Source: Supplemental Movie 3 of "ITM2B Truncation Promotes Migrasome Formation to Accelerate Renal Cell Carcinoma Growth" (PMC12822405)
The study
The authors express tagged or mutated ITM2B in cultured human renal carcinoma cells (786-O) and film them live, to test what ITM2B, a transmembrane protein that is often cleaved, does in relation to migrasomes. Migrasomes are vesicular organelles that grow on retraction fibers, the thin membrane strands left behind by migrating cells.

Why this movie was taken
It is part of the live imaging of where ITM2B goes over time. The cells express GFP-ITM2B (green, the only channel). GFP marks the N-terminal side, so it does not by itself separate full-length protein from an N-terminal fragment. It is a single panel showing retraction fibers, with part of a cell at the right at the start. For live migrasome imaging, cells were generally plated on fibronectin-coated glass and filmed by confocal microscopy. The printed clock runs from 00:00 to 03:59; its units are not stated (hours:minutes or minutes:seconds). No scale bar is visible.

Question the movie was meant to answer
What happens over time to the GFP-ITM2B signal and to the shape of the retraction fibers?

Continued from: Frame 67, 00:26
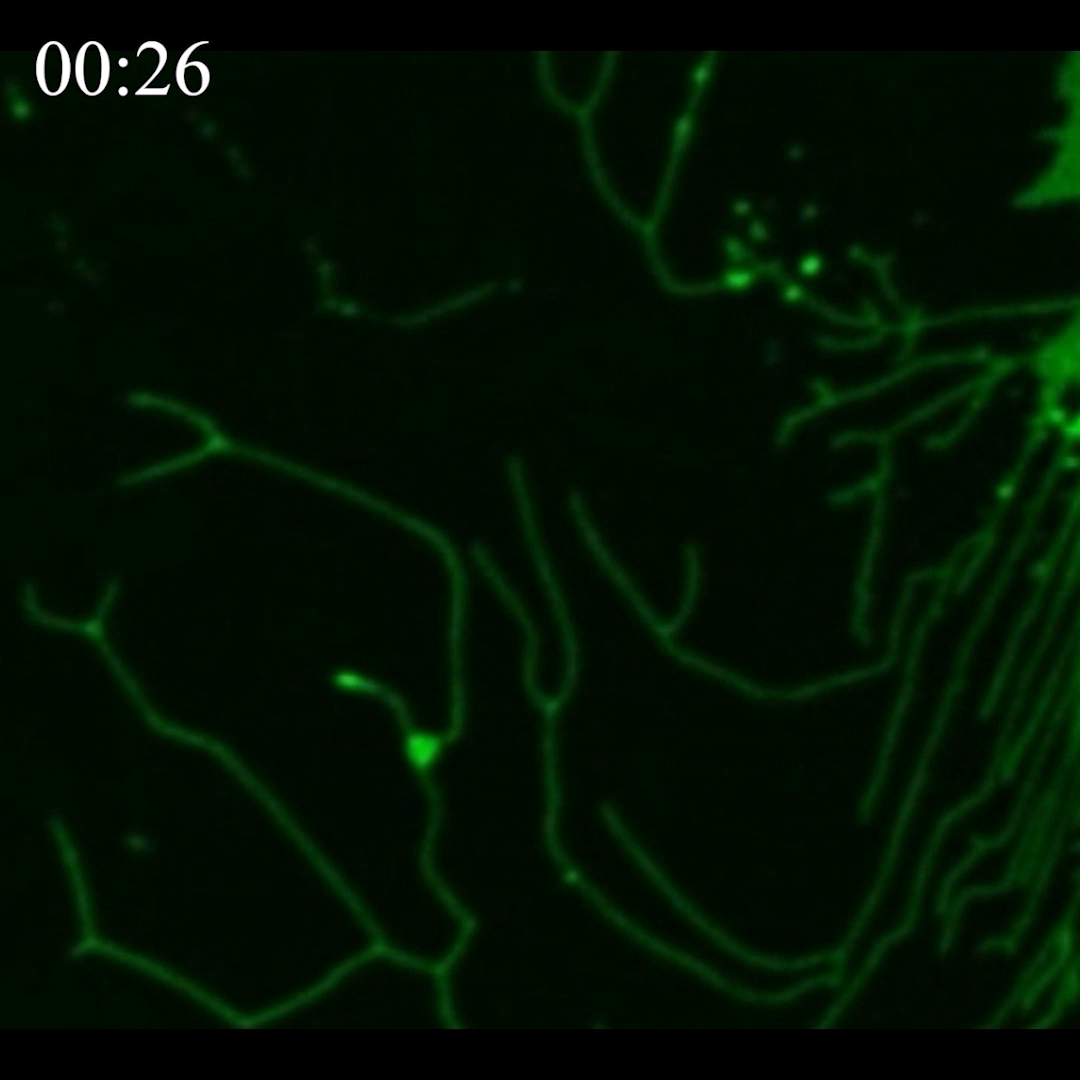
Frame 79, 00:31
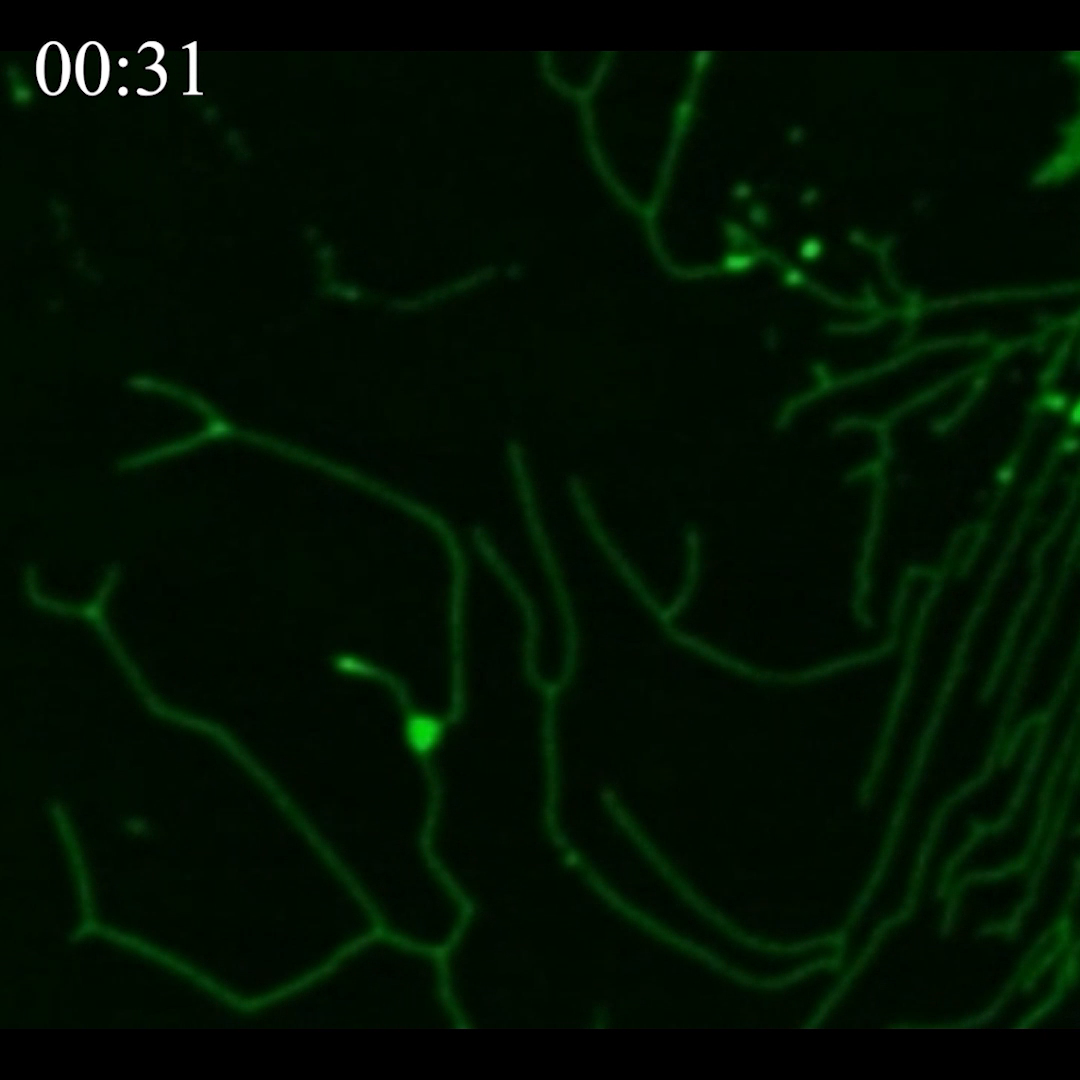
The cell body clears the fan's base, and the last wedge of cytoplasm joining the fiber roots empties early in the interval. It leaves separate strands that run out of view toward the retreating cell. The upper bulge shrinks too, and its pointed corner slides back without an obvious strand at its tip, so the anchor I inferred there has probably let go. A few short free branches in the fan shorten slightly, consistent with membrane tension drawing in weakly held ends.

The bright GFP-ITM2B spots at the fiber roots hold their places relative to the neighboring fibers as the body withdraws. I had said most remained with the cell; several now look stranded on the strands, like the smaller spot further out. They are probably vesicles or thickened membrane left by the draining margin, since they were bright before being exposed and have not clearly grown.

The older network behaves differently: its bright junction is still swelling, now about 1.4 times as wide as at 00:14, while its side branch keeps its length and the fibers stay thin. The membrane must come from elsewhere, probably along the joined fibers, though no flow is visible. The fork upstream keeps its brighter knot.

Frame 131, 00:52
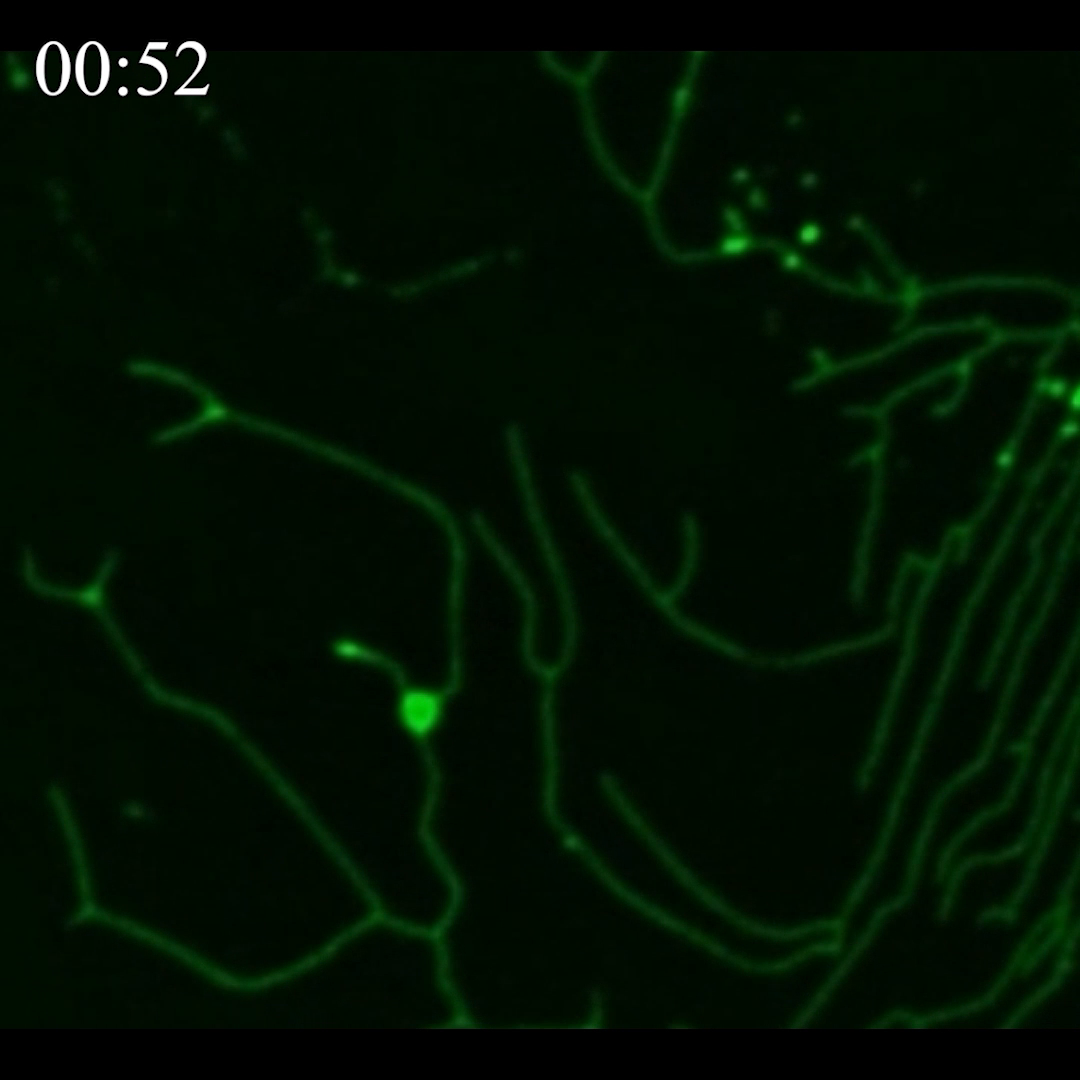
The network shifts from being pulled out to remodelling under its own tension. The last visible edge of the cell's upper bulge leaves view early on. Free branches then shorten: one arm of the fork upstream of the swelling draws in by about a third until roughly 00:43 and then holds, as if it reached a firmer anchor, and several fan twigs shrink or vanish. Kinks beneath the swelling and among the lower fibers relax, so weak anchors are probably yielding to membrane tension.

The swollen junction carries on growing at a slower pace. It widens by about a fifth, gains roughly half again in GFP-ITM2B and turns from an angular knot into a rounder body, while its fibers stay thin. Growth at a fiber junction fits an early migrasome, with membrane and ITM2B probably flowing in from the fibers, though a membrane bead pooling under tension would look similar. The freed arm membrane could feed such swellings, but this movie does not trace that flow, and the first body was growing before any arm shortened.

The upstream and leftmost forks brighten modestly at their junctions. Other junctions do not swell comparably, and the spots stranded near the cell do not clearly grow.

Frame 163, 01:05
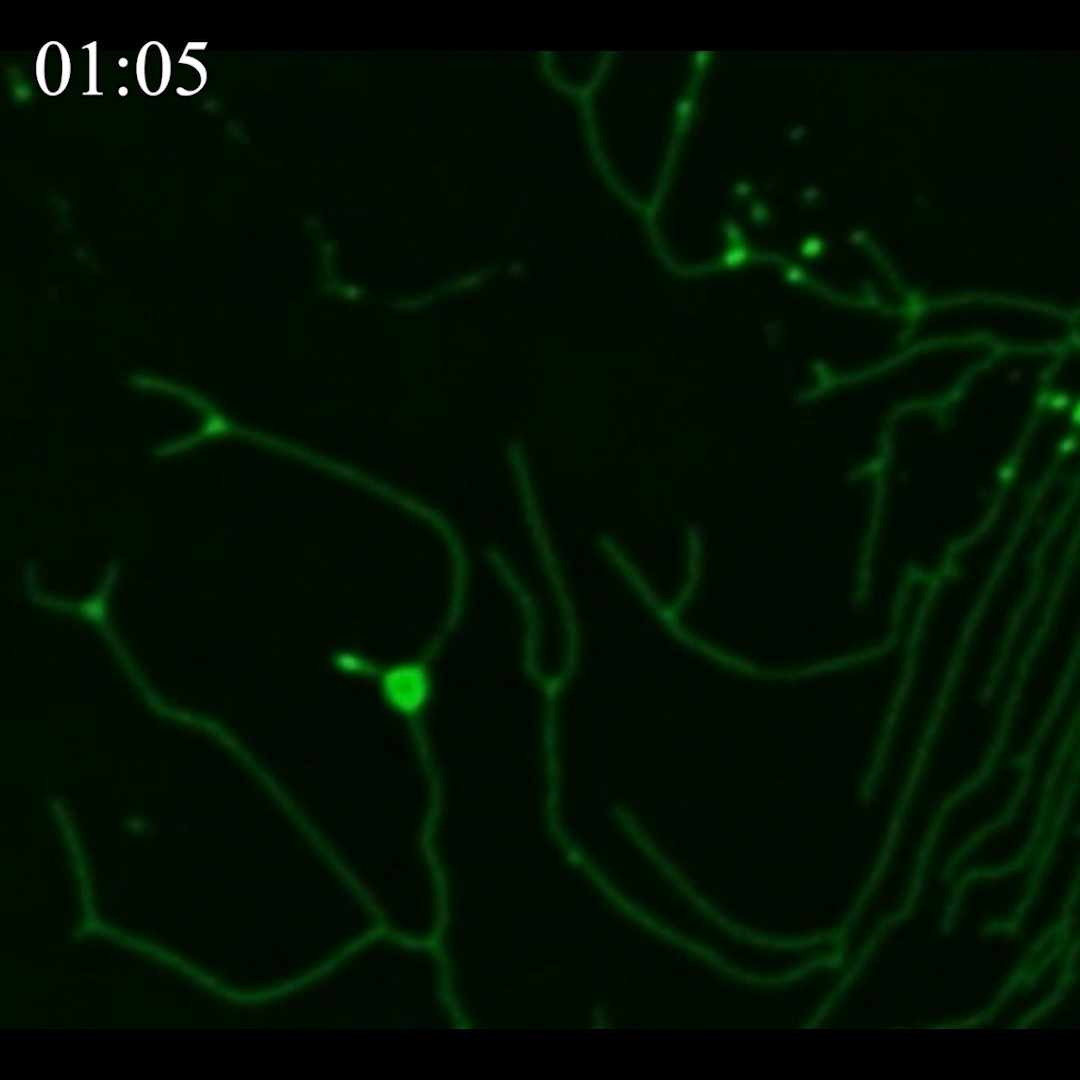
Membrane tension is rearranging the fibers around the swelling and moving the swelling itself. The corner where the upper fiber met it relaxes into a smooth curve, and the kinks in the fiber beneath straighten. Relative to its neighbors, the swollen body then slides gradually up toward the upper fiber and side branch. The side branch's bright tip holds its place while the stretch between shortens, so that tip is probably still anchored and the body hangs from its fibers more than it grips the substrate.

The body becomes rounder and slightly larger, and late in the interval GFP-ITM2B looks a little dimmer at its center than at its rim. That hints at membrane around a lumen, which favors an early migrasome over a solid membrane bead, though saturation or compression could mimic it.

Several free fiber ends nearby retract toward their junctions, and a fan twig disappears, so weak anchors keep failing. Other junctions still do not clearly swell.

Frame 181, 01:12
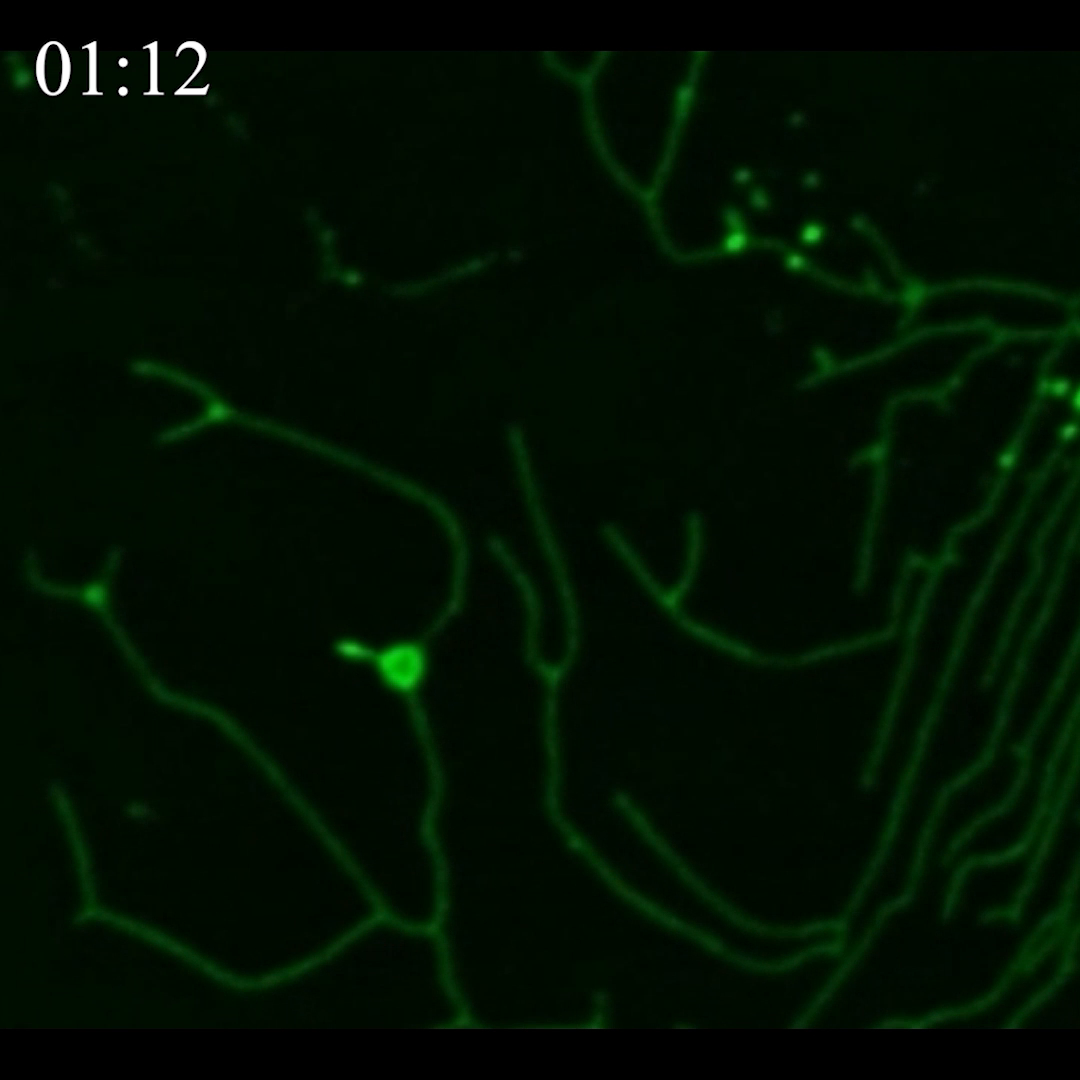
The swelling is now maturing more in internal organization than in size. GFP-ITM2B stays brighter at its rim than at its center throughout the interval, most clearly at the end, so the hint of a lumen no longer rests on a single moment. A membrane protein around a fluid-filled interior would look like this, which strengthens the early migrasome reading over a solid membrane bead, though saturation or compression could still contribute. The body has not clearly widened.

Once the shared drift of the field is discounted, the body still creeps toward the fixed tip of its side branch, which shortens slightly. The upper fiber now straightens next to the body and bends more sharply further out, so that bend is probably a remaining anchor, and the thin, faint stretch between is probably under tension.

The arms of the fork upstream shorten only marginally and most other fibers hold their shape, so the phase of rapid anchor failure seems to be slowing. Other junctions and the stranded spots show no clear swelling.

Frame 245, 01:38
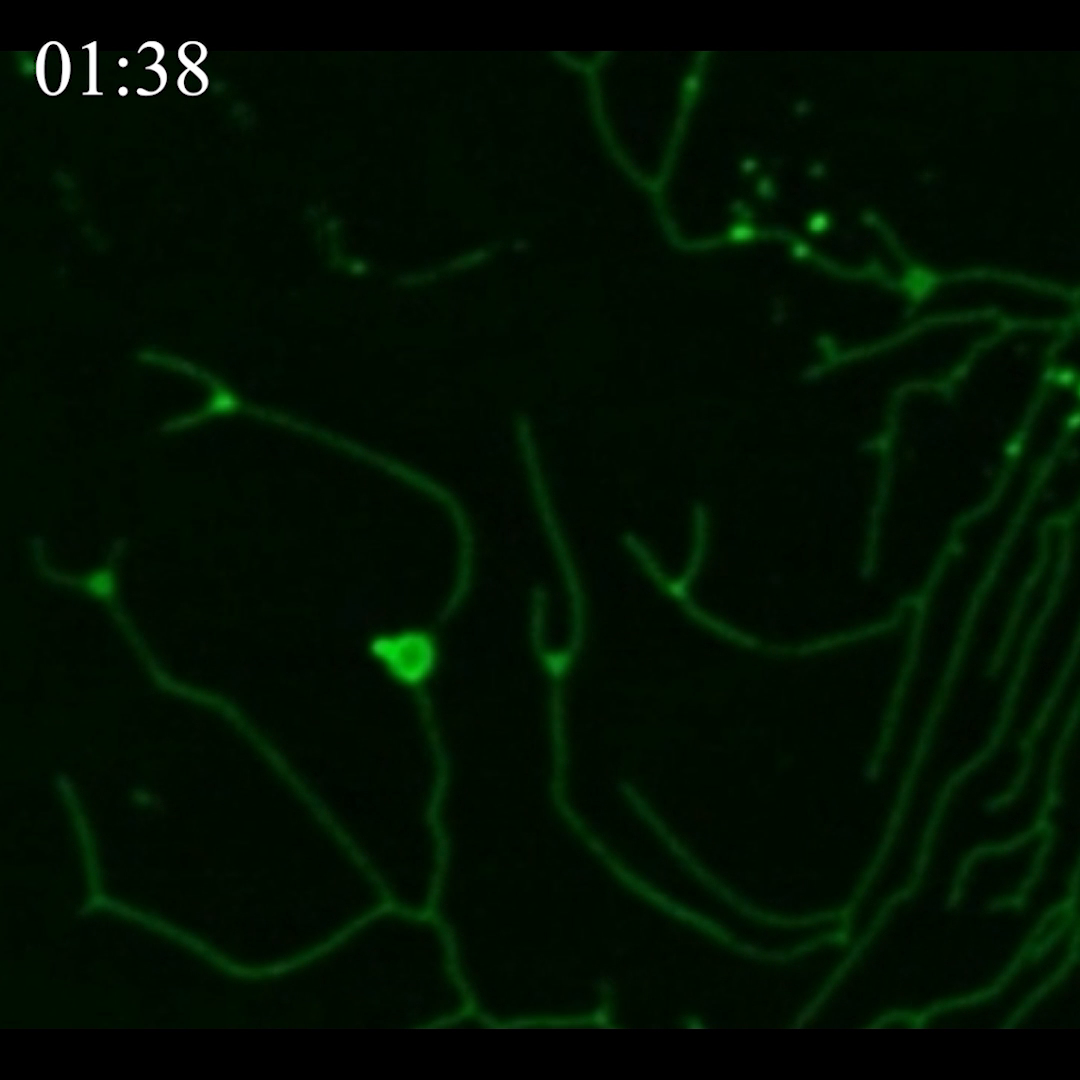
Migrasome-like swelling is spreading to several junctions, and retracting branches probably supply some of the membrane. At the middle fork, the shorter arm draws in abruptly early on, then creeps further. Its junction then brightens with GFP-ITM2B and fills out into a small triangular body that persists. That order fits membrane from a released arm flowing into the junction, although pooling under tension could do this without a dedicated migrasome program.

The main fan junction changes more: it becomes about half again as wide and doubles its signal, gradually and with only slight retraction of its free branches. The fork upstream of the original swelling also gains close to half in signal while one arm keeps its length and the other shortens only slightly at the end, and the leftmost junction thickens modestly. So a visibly retracting arm is not required for a junction to fill.

The original swelling takes up its side branch. The branch's bright tip moves in toward a body that barely shifts against the network, so the tip I called anchored has let go. The body keeps a bright rim and dimmer center, again consistent with a lumen, and widens only slightly.

Elsewhere, a kink and stub among the lower fibers smooth out and free ends shorten, so anchors are still failing.

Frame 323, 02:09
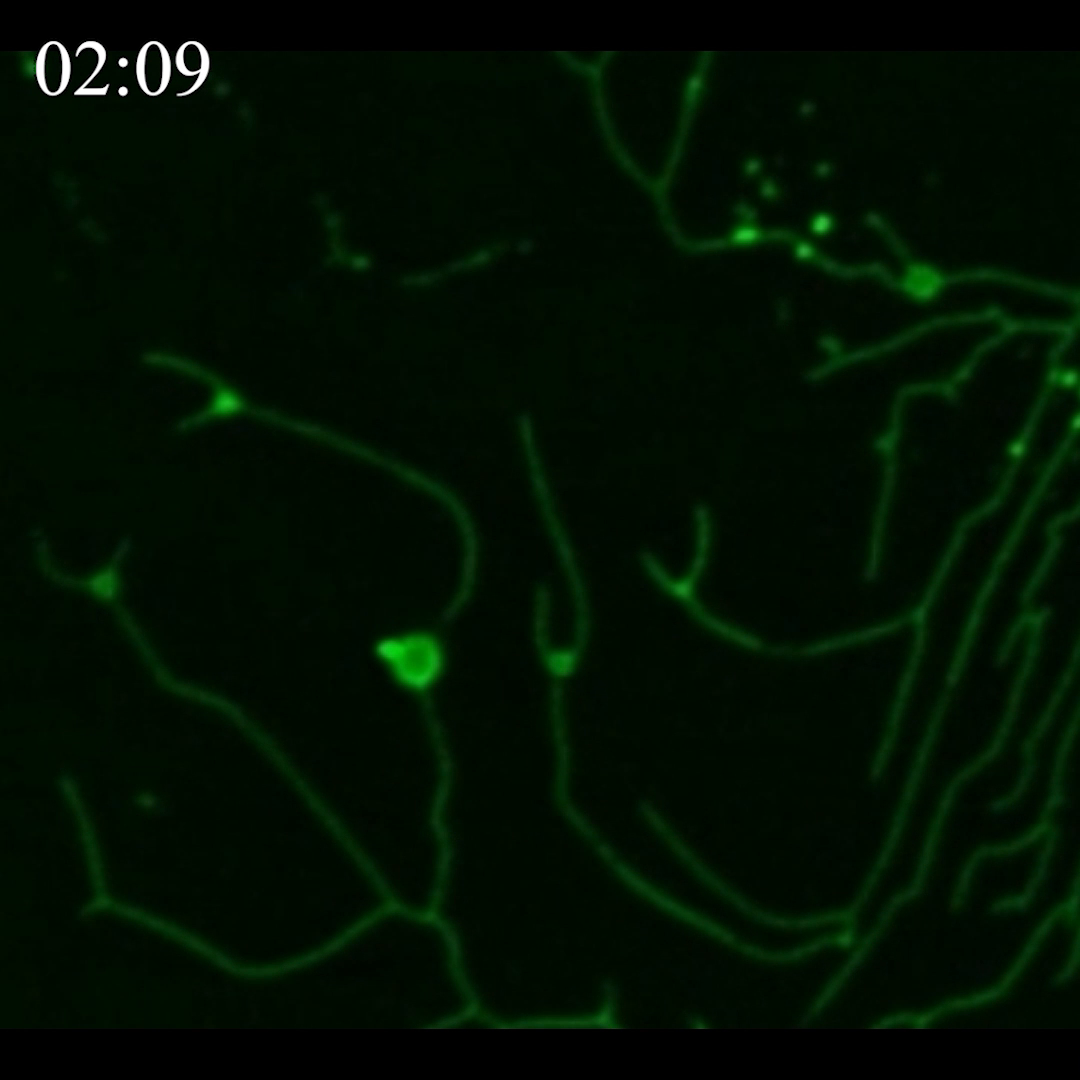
Migrasome-like maturation now reaches a second site. The main fan junction rounds up from an angular knot into a smooth, slightly wider body by about 01:50 and keeps that form. GFP-ITM2B looks brighter at its rim than at its center, suggesting a lumen, as in the original swelling, although the small size limits that reading. The middle fork's triangular junction also fills out modestly. Other migrasomes are known to round up as membrane and fluid enter, and junctions may favor this because several tubes can supply them.

The original body keeps its rim and side bulge without clear growth, so it has probably reached a plateau, perhaps limited by membrane supply or tension.

Some free fork arms and a lower fiber end shorten slightly, but their junctions do not all swell, so released membrane alone probably does not decide where bodies form. Among the crowded lower fibers, a hairpin abruptly gives way late on to a shorter fork, probably through loss of an anchor or attachment. GFP-ITM2B elsewhere stays fairly even.

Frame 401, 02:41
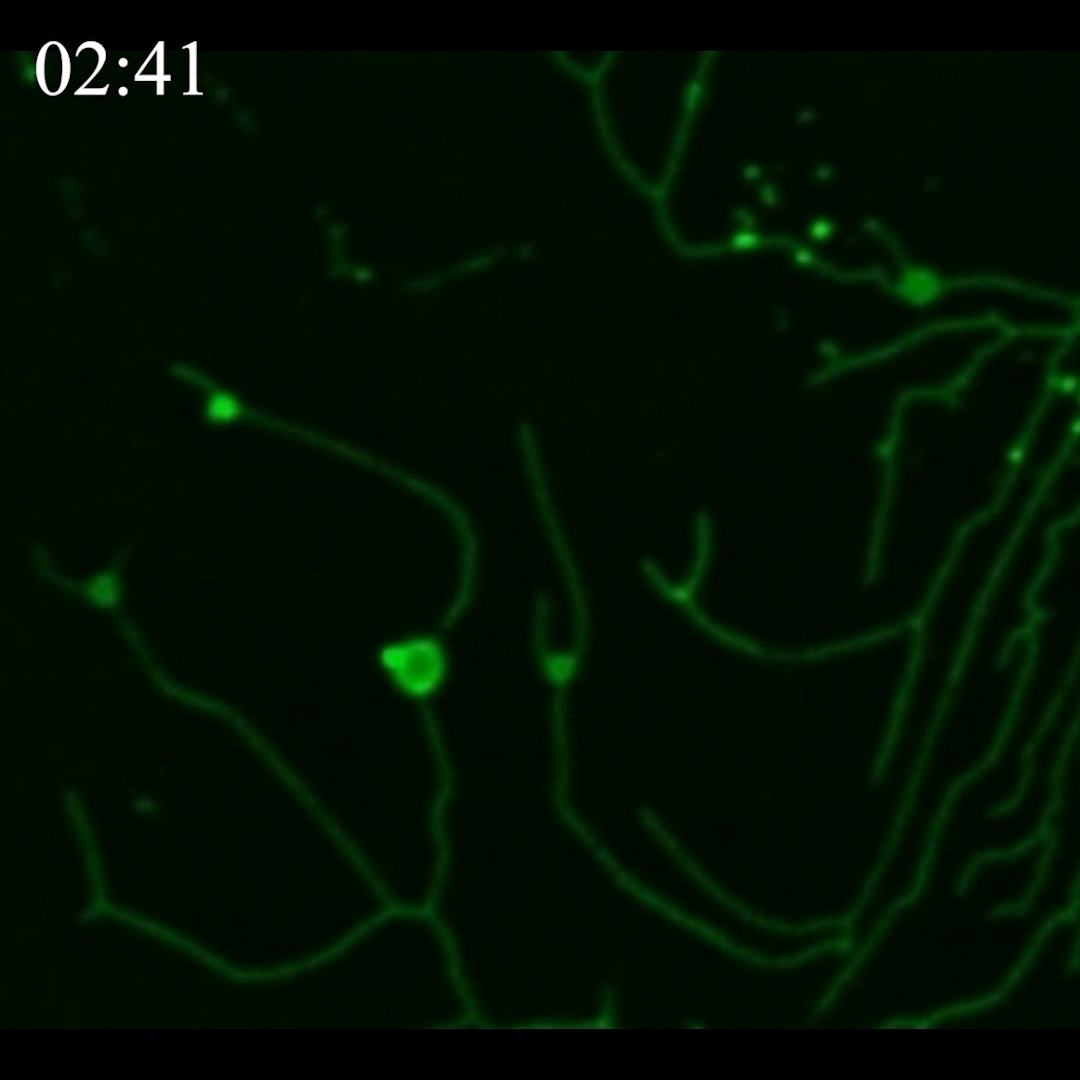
Another migrasome-like body forms, at the fork upstream of the original swelling. Its shorter arm holds its length until about 02:21 and is then drawn in within a few frames, almost gone by 02:25. The junction had already been brightening with GFP-ITM2B before this, goes on doing so afterwards, and rounds from a triangular knot into a compact body once the arm is gone. The longer arm also loses about a quarter of its length. Arm membrane may therefore be added to a swelling already under way rather than start it. This weakens my earlier argument that released membrane does not decide where bodies form only in part: it may help them grow, while the fork nearest the lower fibers still shows little swelling.

The leftmost fork's junction also rounds as its thin arms shorten and fade. The original body keeps its bright rim and dimmer center, while its side bulge becomes blunter, probably as absorbed branch membrane relaxes into it. The main fan body stays round and shows a clear rim around 02:25, but at the end its center is no longer clearly dimmer, so a lumen there remains uncertain. Most long fibers keep their paths and fairly even GFP-ITM2B, so remodelling is now mainly local.

